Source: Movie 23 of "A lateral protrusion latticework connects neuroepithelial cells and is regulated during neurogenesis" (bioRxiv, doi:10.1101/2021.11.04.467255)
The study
The authors label scattered cells in the chick embryonic spinal cord by electroporation and film the apical ends (endfeet) of neuroepithelial cells in living explants, to describe their membrane protrusions and the cytoskeleton involved.

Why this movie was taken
It is the vehicle control of a drug set. Explants (stage HH17-18) were incubated for one hour with DMSO (this movie), latrunculin-A (blocks actin polymerisation) or Taxol (stabilises microtubules) before filming; the drugs are in companion movies. The view is en face, from the apical surface. Single greyscale panel: pm-eGFP, a plasma membrane marker, expressed in a mosaic, so dark areas may contain unlabelled cells. Frames are maximum intensity projections of deconvolved stacks (typically 10 sections, 0.5 µm apart), widefield microscope, 37 °C. One frame every 5 s; printed clock (read as min:s) runs 00:00 to 15:00. No scale bar is visible in the two frames seen.

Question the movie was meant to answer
How do the membranes and any protrusions of labelled endfeet behave over time in vehicle-treated tissue, as a baseline for the drug-treated explants?

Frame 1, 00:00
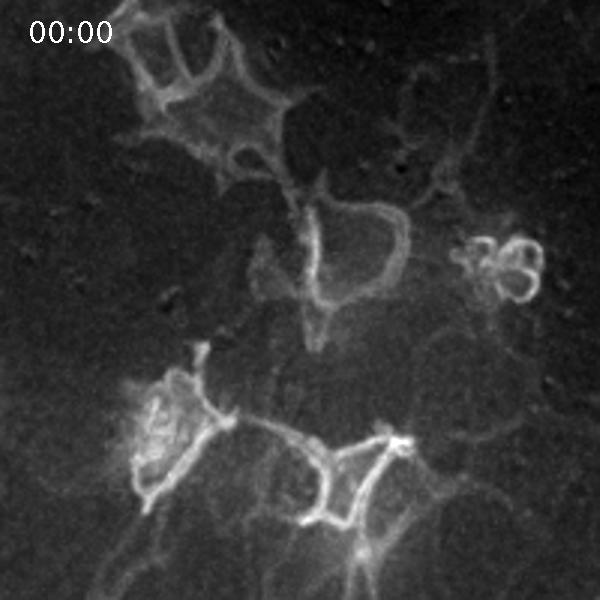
Neuroepithelial cells span the wall of the neural tube, and each ends at the lumen in a small apical endfoot, ringed by adherens junctions and an actomyosin cable that tie it to its neighbours. Looking down on this surface, we see only the endfeet that took up pm-eGFP; unlabelled neighbours probably fill much of the dark space between them.

Several labelled endfeet keep polygonal outlines with concave sides and sharp corners, as expected of cells held under tension at shared vertices, so an hour in DMSO has left them recognisably epithelial. Membrane also extends beyond these outlines. One bright endfoot has a folded apical surface and sends a short, blunt-tipped process from its edge. From near its corner, a thin curved strand runs to a small four-sided endfoot, and fainter processes leave other corners. These could be protrusions reaching over or between unlabelled cells, or labelled membrane lying deeper, since the projection merges depths. A separate cluster of round, membrane-bound profiles probably represents blebs or a dying cell's fragments.

One frame cannot show which extensions are moving. Protrusions elsewhere commonly depend on actin, sometimes with microtubules; this baseline will show their normal behaviour before either is perturbed.

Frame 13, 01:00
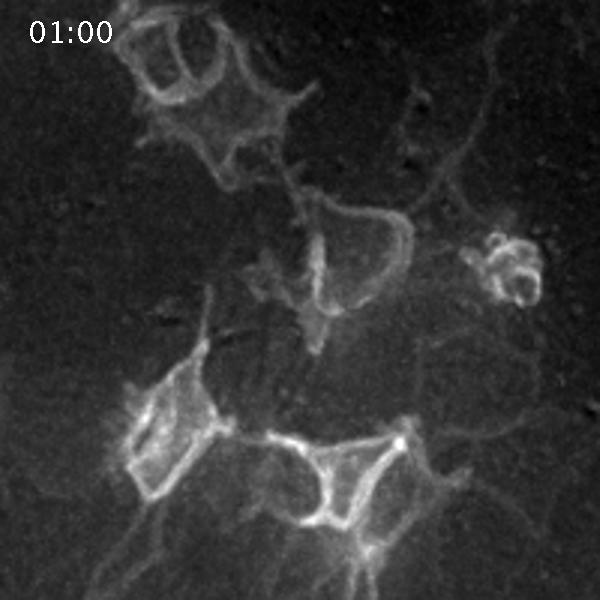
The labelled endfeet keep their overall outlines over this minute while remodelling the membrane beyond them, so the extensions are more labile than the cell borders, which adherens junctions probably hold in place. The bright endfoot's blunt process grows a thin thread from its tip: it appears by 00:20, is shorter again at 00:40, then reaches nearly half the endfoot's length by 01:00. The membrane at its base becomes a smooth taper. This resembles a filopodium pushed out by actin polymerisation, perhaps using membrane from the folded surface, though no actin is labelled here.

The strand toward the four-sided endfoot straightens, then fades nearest the bright endfoot, which carries its own ragged tuft of short projections. By 00:50 it looks like an arm of the four-sided endfoot, so it is probably a protrusion rather than unrelated membrane. It may still run just beneath the junctions, as protrusions of these cells do in other movies of this study; the two cells' protrusions may only touch or overlap.

The upper endfoot sharpens a corner spike, and the bleb-like cluster rearranges, so its membrane is still dynamic.

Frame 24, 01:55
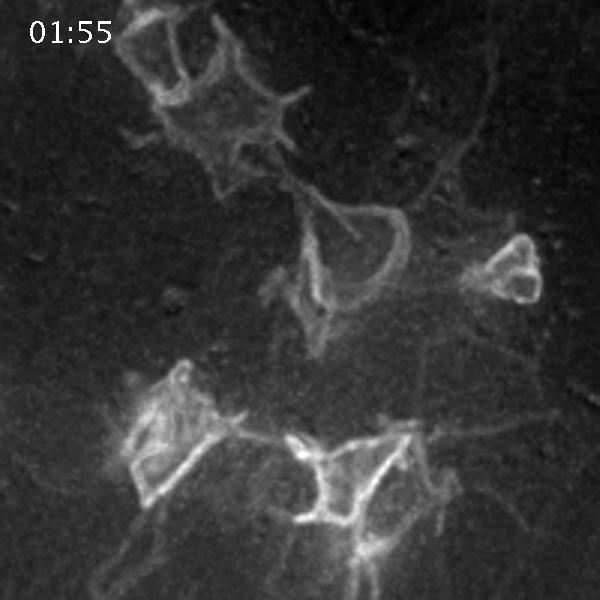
The endfeet are now withdrawing protrusions as readily as they extended them, while most junctional outlines persist. The bright endfoot's thread is still long at 01:10, shortens to a stub by 01:30 and is gone by 01:45, so it lasted little more than a minute. That turnover fits a filopodium whose actin core is disassembled or pulled rearward. The taper beneath also shortens to a blunt, looped tip and the apical surface looks more folded, perhaps because the membrane was taken back.

The link to the four-sided endfoot survives. That cell's thick arm shortens while the thin strand from the bright endfoot's corner lengthens, so I was too quick to assign the strand to the four-sided cell; both may contribute.

A fine process or fold appears across the middle endfoot's apical face by 01:45 and lengthens. The bleb-like cluster resolves into a compact, subdivided triangle, which makes dying-cell debris less likely and a small endfoot shedding or resorbing surface membrane more plausible.

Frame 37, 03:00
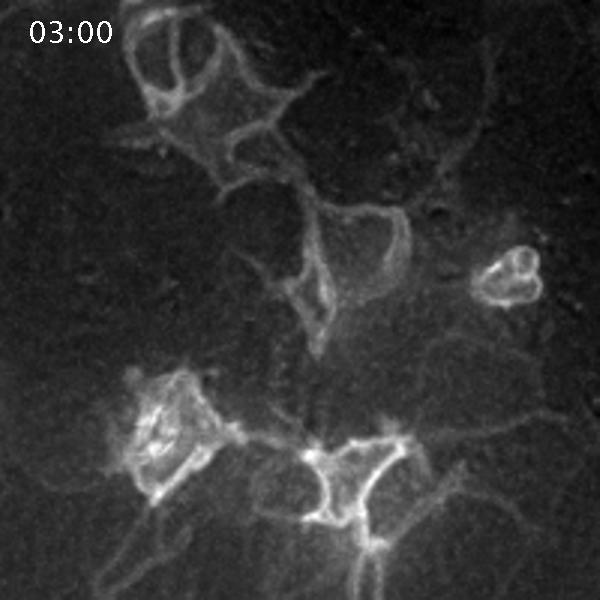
The endfeet keep trading membrane between protrusions and apical surface, and the junctional outlines now bend too. The four-sided endfoot's thick arm curls back by 02:15 and condenses into a knot at its corner, while the thin strand to the bright endfoot persists. By 02:30 a faint ring runs between this cell's two left-hand corners. It may be fine membrane following the border of an unlabelled or weakly labelled neighbour, or lie at another depth. The opposite, nearly straight side becomes concave, suggesting a changed balance of junctional tension or a rounding neighbour.

The line across the middle endfoot's apical face is gone by about 02:30, so it was a short-lived process or fold; the ragged tuft beside this cell narrows to a tapered process. The upper endfoot lengthens one corner spike and loses its partner. The triangular profile loses its ragged tip but stays a smooth, three-chambered body, and its bright membrane covers about 30% more area than at 01:55. That argues against simple resorption, although no clear new bleb forms.

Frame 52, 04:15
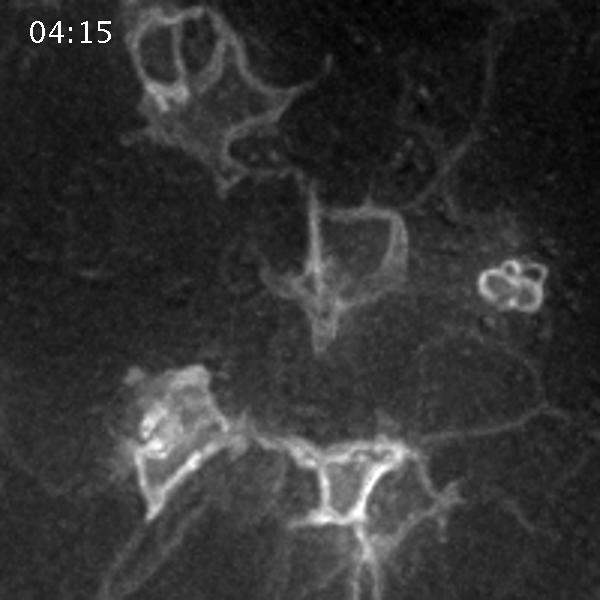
The endfeet are re-using the same corners for protrusion. The four-sided endfoot's knot, which I described as a withdrawn arm, starts extending again by 03:40, and by 04:15 it is a thick process reaching the tuft at the bright endfoot's corner. The earlier withdrawal was therefore reversible, perhaps with actin assembly persisting or restarting at that vertex. Contact alone cannot show whether the two cells adhere.

The faint ring beside this cell fades, which favours a transient membrane process or a depth change over a stable neighbour's border. A new spike leaves the lower corner there, and the side between those corners straightens, suggesting tension shifts reversibly.

The bright endfoot draws an upper corner into a point by 03:50, then blunts it into a broad, ruffle-like edge. The upper endfoot loses one of two strands linking it to the middle endfoot, leaving an open bay. The bleb-like profile gains extra lobes, supporting continued blebbing.

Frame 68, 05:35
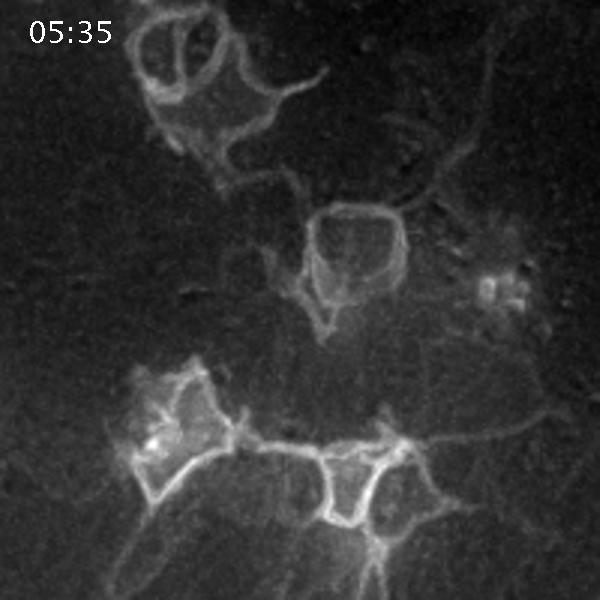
The endfeet now pass through a full protrusion cycle at several corners while the middle one rounds up. The bright endfoot drives a tapered spike from its lower corner, conspicuous from 04:30 to 04:55, and withdraws most of it by 05:35. Its upper ruffle narrows to a point, splits into short projections at 04:55, then blunts again, so one corner can switch between broad and filopodium-like forms, probably through reorganised actin.

The four-sided endfoot resorbs its lower spike but keeps the arm toward the bright endfoot, which thins into a smooth strand, so persistence differs between corners of one cell.

The middle endfoot loses its tall upper spike by about 05:10, and its outline becomes dome-like. Junctional tension may have eased there, or its apical membrane may be bulging over the junctions. The upper endfoot withdraws its left process while its right spike thickens.

The bleb-like profile's lobes shrink and then collapse into indistinct patches, suggesting resorption or breakup, though leaving focus could contribute; continued blebbing alone no longer explains it.

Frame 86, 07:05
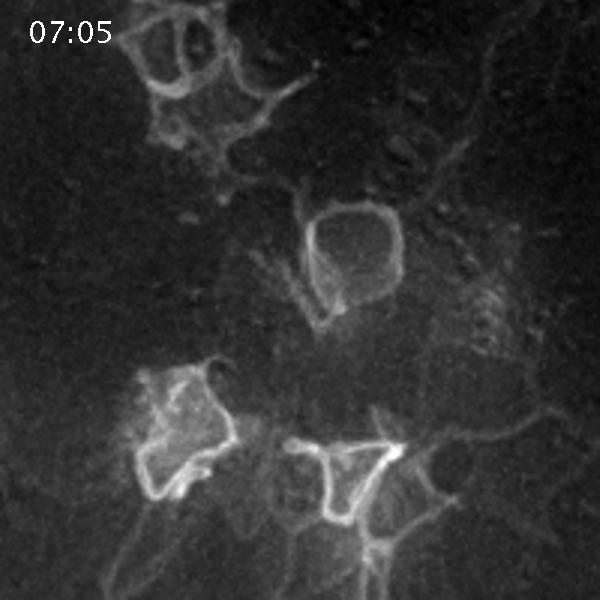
The endfeet now break their longest-lived contact. The four-sided endfoot's arm still reaches the bright endfoot at 05:50, thins where they meet by 06:05 and is separated by 06:20, then shortens into a thick, knob-ended stub. Most of the bridge was therefore this cell's membrane, and any adhesion was reversible; actin disassembly or actomyosin pulling could drive the withdrawal. The bright endfoot keeps a faint fan at the former contact, probably a thin lamella-like sheet.

The four-sided endfoot also runs a quick cycle at its opposite upper corner: a thin, filopodium-like spike is long by 06:20, thickens as it shortens, and is a faint stub by 07:05. The bright endfoot meanwhile pushes a folded tongue from its lower edge, so protrusion is not confined to corners, and its upper spike curls into a hook.

The middle endfoot stays rounded, making its change more than a brief fluctuation. A detached membrane speck appears below the upper endfoot by 05:50 and briefly lengthens into a wedge. The bleb-like profile blurs into a haze and has lost about four-fifths of its signal since 04:00; fragments left in place should have stayed visible, so its membrane has probably left the imaged depth or been removed.

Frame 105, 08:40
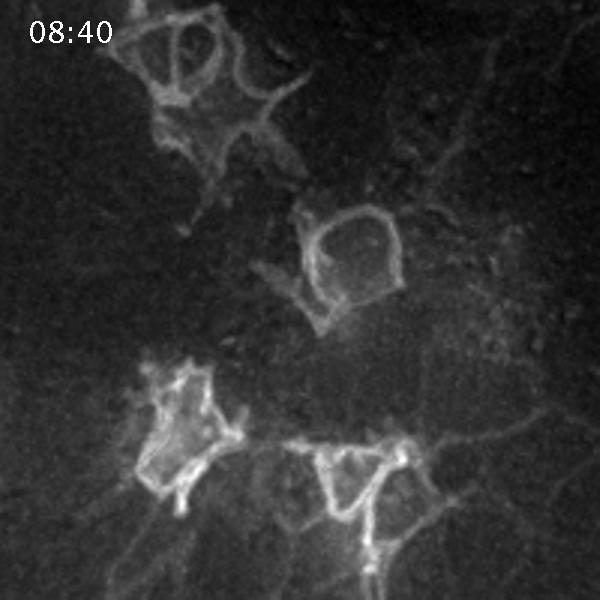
The endfeet switch between sheet-like and finger-like protrusions while the middle one regains corners. The upper endfoot's thin link to the middle endfoot fades by about 07:50. By 08:25 a broad, faint process extends from a nearby corner toward that cell, and a fine process descends from its lower corner to the membrane speck already lying in the gap, meeting or overlapping it by about 08:30. The speck may be left-over membrane or the visible end of a process that was otherwise too faint or out of plane. Repeated protrusion into the same gap suggests the vertices stay competent to protrude, probably through local actin assembly.

The bright endfoot narrows its folded lower tongue into a stout finger by 08:25 and withdraws its upper hook by 08:40, while the fan facing the four-sided endfoot compacts into a point with a short spike. Its upper outline turns jagged and indented late, perhaps as the apical surface contracts. The four-sided endfoot keeps its stub, but the opposite corner changes from a spike to a ruffled tuft.

The middle endfoot's sharper right side shows that its rounding, which I called more than a brief fluctuation, is at least partly reversible, consistent with restored junctional tension.

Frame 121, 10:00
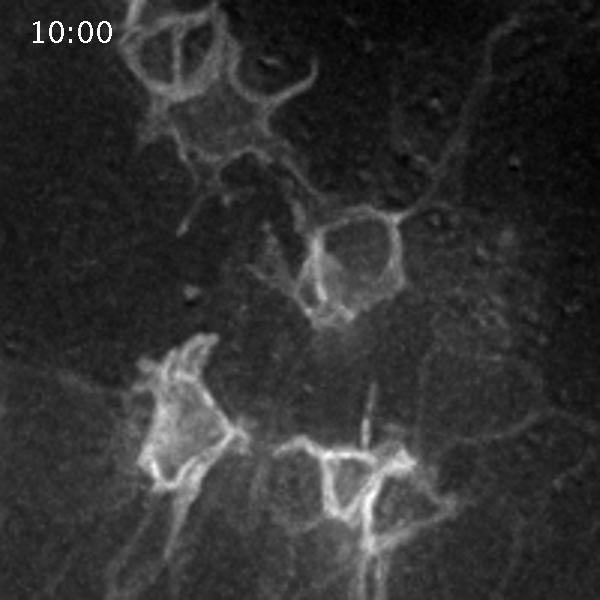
The endfeet now extend membrane into several gaps at once, and the middle one regains its corners. The four-sided endfoot sends a thin, straight process from its upper edge, beside rather than at a corner. It is a stub by 08:55, about as long as the endfoot by 09:35 to 09:45, and slightly shorter by 10:00. This speed and shape suggest a filopodium driven by actin assembly. The same cell's arm re-extends toward the bright endfoot by 09:20, then shortens and bends without a lasting bridge, so it still probes its former contact.

The bright endfoot stretches its stout lower finger into a long taper and raises a folded tongue above. Its indented side straightens, so the contraction I suggested was at most brief.

The upper endfoot's broad process gives way to a thin strand reaching the middle endfoot's corner. The middle endfoot's opposite upper corner sharpens where it meets a long, faint process, supporting reversible rounding and perhaps restored tension.

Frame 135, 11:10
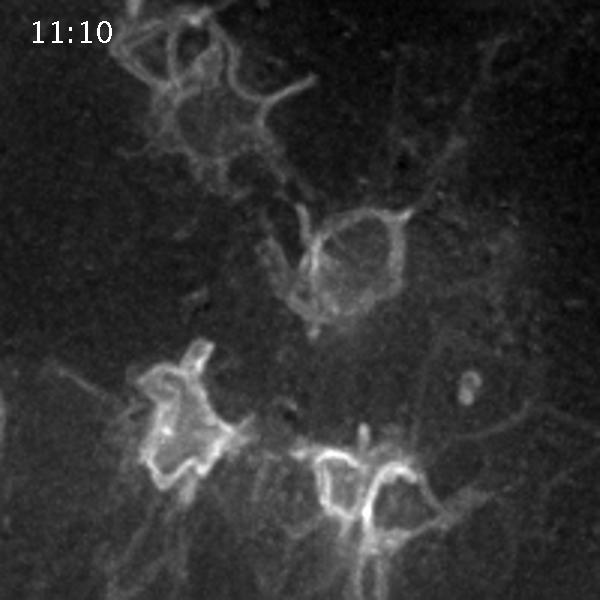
The endfeet now mostly retract long processes, while the bases of those processes stay active. The four-sided endfoot's thin filopodium-like process shortens by 10:25, regrows by 10:45 and is still long at 11:00, then collapses to a thick stub within 10 s. This suggests that growth and shrinkage alternate at its tip until the actin core is lost or pulled in. The same cell's arm shortens and frays, and its upper outline rounds away from the adjoining arched profile.

The bright endfoot withdraws its long lower finger through a knob-tipped stage at 11:00, leaving a faint stub and a notched edge. Its folded upper tongue narrows to one blunt finger, while its right corner turns from a tuft into a spike facing the former contact.

The upper endfoot's link to the middle endfoot becomes faint and broken. Its fine lower process fades at the base by about 10:30, leaving a separate rod that dims by 11:10, so the far membrane outlasts its visible connection; a fringe of short projections remains. The middle endfoot instead thickens two processes on that side. Paired round vesicles appear away from these cells between 10:50 and 10:55; their abrupt arrival fits debris drifting in the lumen better than local blebbing.

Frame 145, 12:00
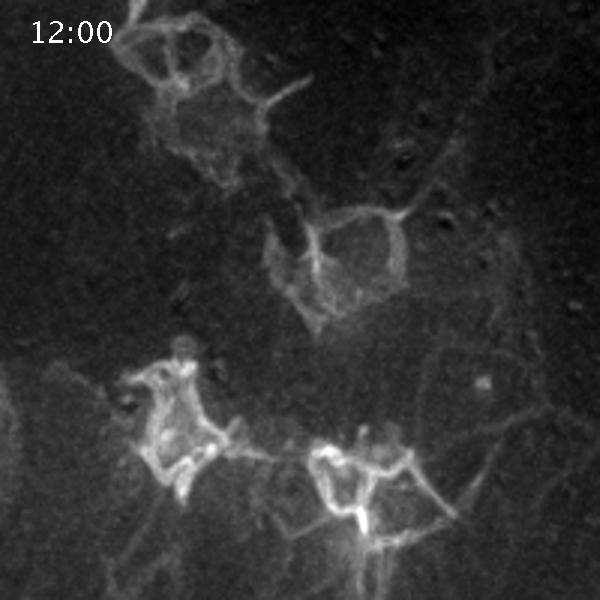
The endfeet rebuild contacts across the gaps, and the strand between the bright and four-sided cells changes hands or was shared from the start. The four-sided endfoot's arm spins out a thin strand that touches or overlaps the bright endfoot at about 11:25. By 11:30 the break opens beside the four-sided cell, so the middle of the strand now belongs to a process of the bright endfoot. The four-sided cell's remnant rounds up by 11:45, while the bright endfoot's process straightens into a taper spanning most of the gap by 12:00. Two protrusions meeting near their tips would explain this, so either cell can make the bridge. The bright endfoot's lower stub lengthens into a stout finger, while its upper finger ends as a dim, rounded knob, perhaps a bleb whose membrane has lost cortical support.

The arched profile beside the four-sided endfoot becomes angular with straight sides by 11:45, probably because junctional tension rises again, as suggested for the middle endfoot. That endfoot draws its lower edge into a point, and its link to the upper endfoot is restored as a broader band.

The paired vesicles change shape and dim but stay nearby, so they are probably tumbling while loosely held, rather than drifting freely as I suggested.

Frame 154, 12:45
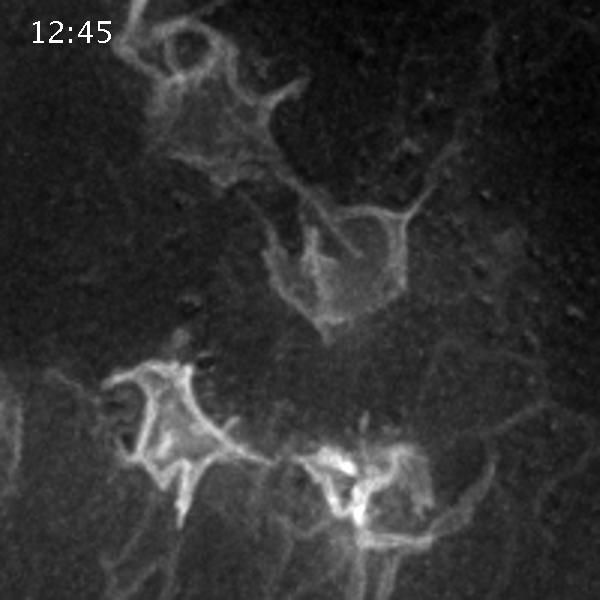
The endfeet now show that a protrusion can run across a labelled neighbour's apical face in projection. The upper endfoot's broad link narrows to a strand whose tip passes the middle endfoot's border by 12:20 and lies well inside its outline by 12:45. The process could slide over the luminal surface, but corner protrusions of these cells lie just beneath the junctions in other movies of this study, so it may equally pass under the neighbour's rim. The brief line I saw there early on may have been similar.

The angular profile beside the four-sided endfoot loses its straight side between 12:15 and 12:20: the side springs free of the lower corner, then folds into a frayed sheet, while the process beyond that corner broadens. So abrupt a release suggests this edge was a taut protrusion rather than a junction, so I was probably wrong to read junctional tension there.

The bright and four-sided endfeet now point tapered processes at each other, nearly touching by 12:45. The bright endfoot's far side, once a ragged fringe, is now a smooth concave border. Its lower finger lengthens to a slender tip, while its bleb-like knob shrinks and fades. The four-sided cell's upright filopodium-like process regrows by 12:30, then shortens. The paired vesicles fade out by 12:30.

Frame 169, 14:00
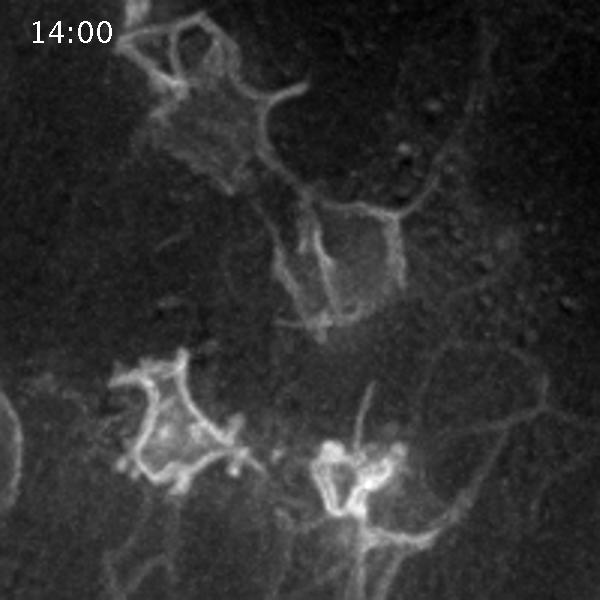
The bright and four-sided endfeet turn their near-contact into a bridge only for a moment, then both pull membrane back toward their corners. A thin line joins them at about 12:55 and has parted again by 13:05. The four-sided cell's pointed process shortens and is a rounded knob by 13:50, while the bright endfoot's opposing process frays, with a small knob at its base. A speck left in the gap may be a shed tip or an out-of-plane remnant. The bright endfoot's lower finger lengthens until about 13:35, then collapses to a stub within 15 s, as the nearby edge smooths. Fast actin disassembly or actomyosin pulling could explain this, with knobs as temporary membrane stores.

Protrusion is not shut down globally: the four-sided cell's upright filopodium-like process regrows from about 13:10 and stays long, while its frayed sheet condenses into a stout, lobed arm. Control is therefore probably local. This cell's enclosed face is now less than half its area at 00:00, from constriction or from membrane folding over it.

The upper endfoot withdraws the strand lying across the middle endfoot by about 13:05 but keeps its link at the corner, so that overlap lasted under a minute. The middle endfoot sprouts a fine sideways process at its lower corner by 14:00.

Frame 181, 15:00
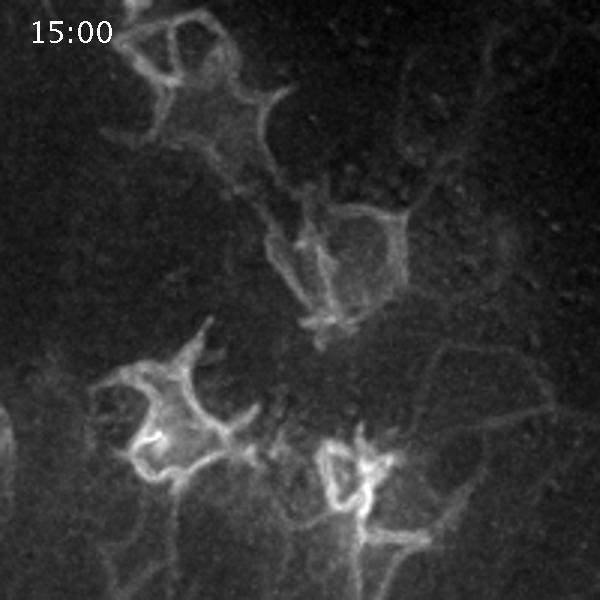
The bright endfoot now leads the probing, with different corners extending and withdrawing independently. Its frayed corner spins out a very thin thread by 14:10, which bends down to meet or overlap a curved strand from beneath the four-sided endfoot until about 14:40, then largely disappears by 14:50. So the two cells still probe the gap after their direct contact, by a different route. Just above, a knob stretches into a pointed finger, and the upper corner, blunt until 14:40, grows a tapered spike by 15:00, probably by rapid actin assembly using membrane held in the knobs. A bright line inside this endfoot suggests an apical fold.

The four-sided endfoot's upright process collapses to a stub after 14:40. The upper endfoot replaces its diffuse lower fringe with a sharp concave edge and a sideways process, while its link to the middle endfoot frays.

Over 15 minutes in DMSO, the labelled endfeet thus keep their places while their protrusions turn over within tens of seconds to minutes. Their outlines change too, but more slowly: the bright endfoot ends star-shaped, and the four-sided one encloses a little over half its starting area, though it has widened again since 14:00. This is the baseline for the drug-treated explants.

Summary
Neuroepithelial endfeet combine lasting anchorage at the lumen with labile membrane beyond their borders. Junctions, unlabelled here, probably hold each cell in place, while actin probably drives the protrusions. A sub-apical actomyosin cable is linked to these junctions (PMC5653239), and other movies of this study place corner protrusions just beneath them.

The labelled endfeet kept their neighbourhood for 15 minutes. Thin processes grew and collapsed within tens of seconds to a few minutes: the bright endfoot's first thread lasted from about 00:20 to 01:45, and the four-sided endfoot's upright process went from long to a stub within 10 s after 11:00. Broader forms included ruffles, tongues and fans. The bridge between these two cells persisted, with interruptions near 00:50 and 04:00, until about 06:15, then reformed only momentarily near 11:25 and 12:55. The bleb-like profile shrank, blurred and was nearly gone by 07:05, probably leaving the imaged depth or being removed. The upper endfoot's strand overlay the middle endfoot from about 12:20 to 13:00.

Outlines remodelled too, but more slowly than the protrusions: the bright endfoot ended star-shaped, and the four-sided one enclosed about 55% of its starting area.

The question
Vehicle-treated endfeet protrude continuously, in both finger-like and sheet-like forms, mostly from corners but also from edges, and they withdraw these extensions without an obvious overall decline. Growth and collapse show at 00:20–01:45 and 10:45–11:10, sheet-to-finger changes at 07:05–08:40, and contacts forming and breaking at 05:50–06:20, 11:25–11:30 and 12:55–13:05.

The movie answers the descriptive question clearly for a few labelled cells. It is only a partial baseline: one explant, no counts, no scale, and depths merged by projection, so luminal and sub-apical protrusions cannot be told apart. It cannot show which cytoskeleton drives each form or whether DMSO itself changes behaviour; that needs the drug movies and untreated tissue.

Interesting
1. Protrusion sites are re-used. The bright and four-sided endfeet probe the same gap from the same corners (02:15–04:15, 11:25–12:55), and the four-sided cell's upright process grows four times from one stretch of edge (peaks near 09:45, 10:45, 12:30 and 14:30). Local actin-regulatory sites may persist at vertices and at some edges. I am confident of the re-use, not the cause. Test: image F-actin, a junction marker and membrane together, and compare protrusion rates at vertices and edges.

2. The upper endfoot's strand overlies the middle endfoot's apical face (12:20–13:00), and a similar line appeared there at about 01:40–02:15. Protrusions may let cells sample neighbours beyond shared junctions. I am fairly sure of the later overlap, but it could pass over the lumen side or beneath the junctions, and nothing here reports signalling. Test: label neighbours in two colours, resolve depth by confocal or electron microscopy, and image signalling reporters.

3. The four-sided endfoot's enclosed area falls by about 30% by 12:00 and 45% by 14:55, although membrane folded over it blurs the late values. Prospective neurons shrink their apical surface before detaching (PMC5945229), and neuroepithelial cells also constrict apically in mitosis (PMC10570144); folding or tilting could look the same. I am fairly sure of the decrease, not of its meaning. Test: film for hours with junction, myosin, chromatin and neuronal differentiation markers, measuring apical area in three dimensions.

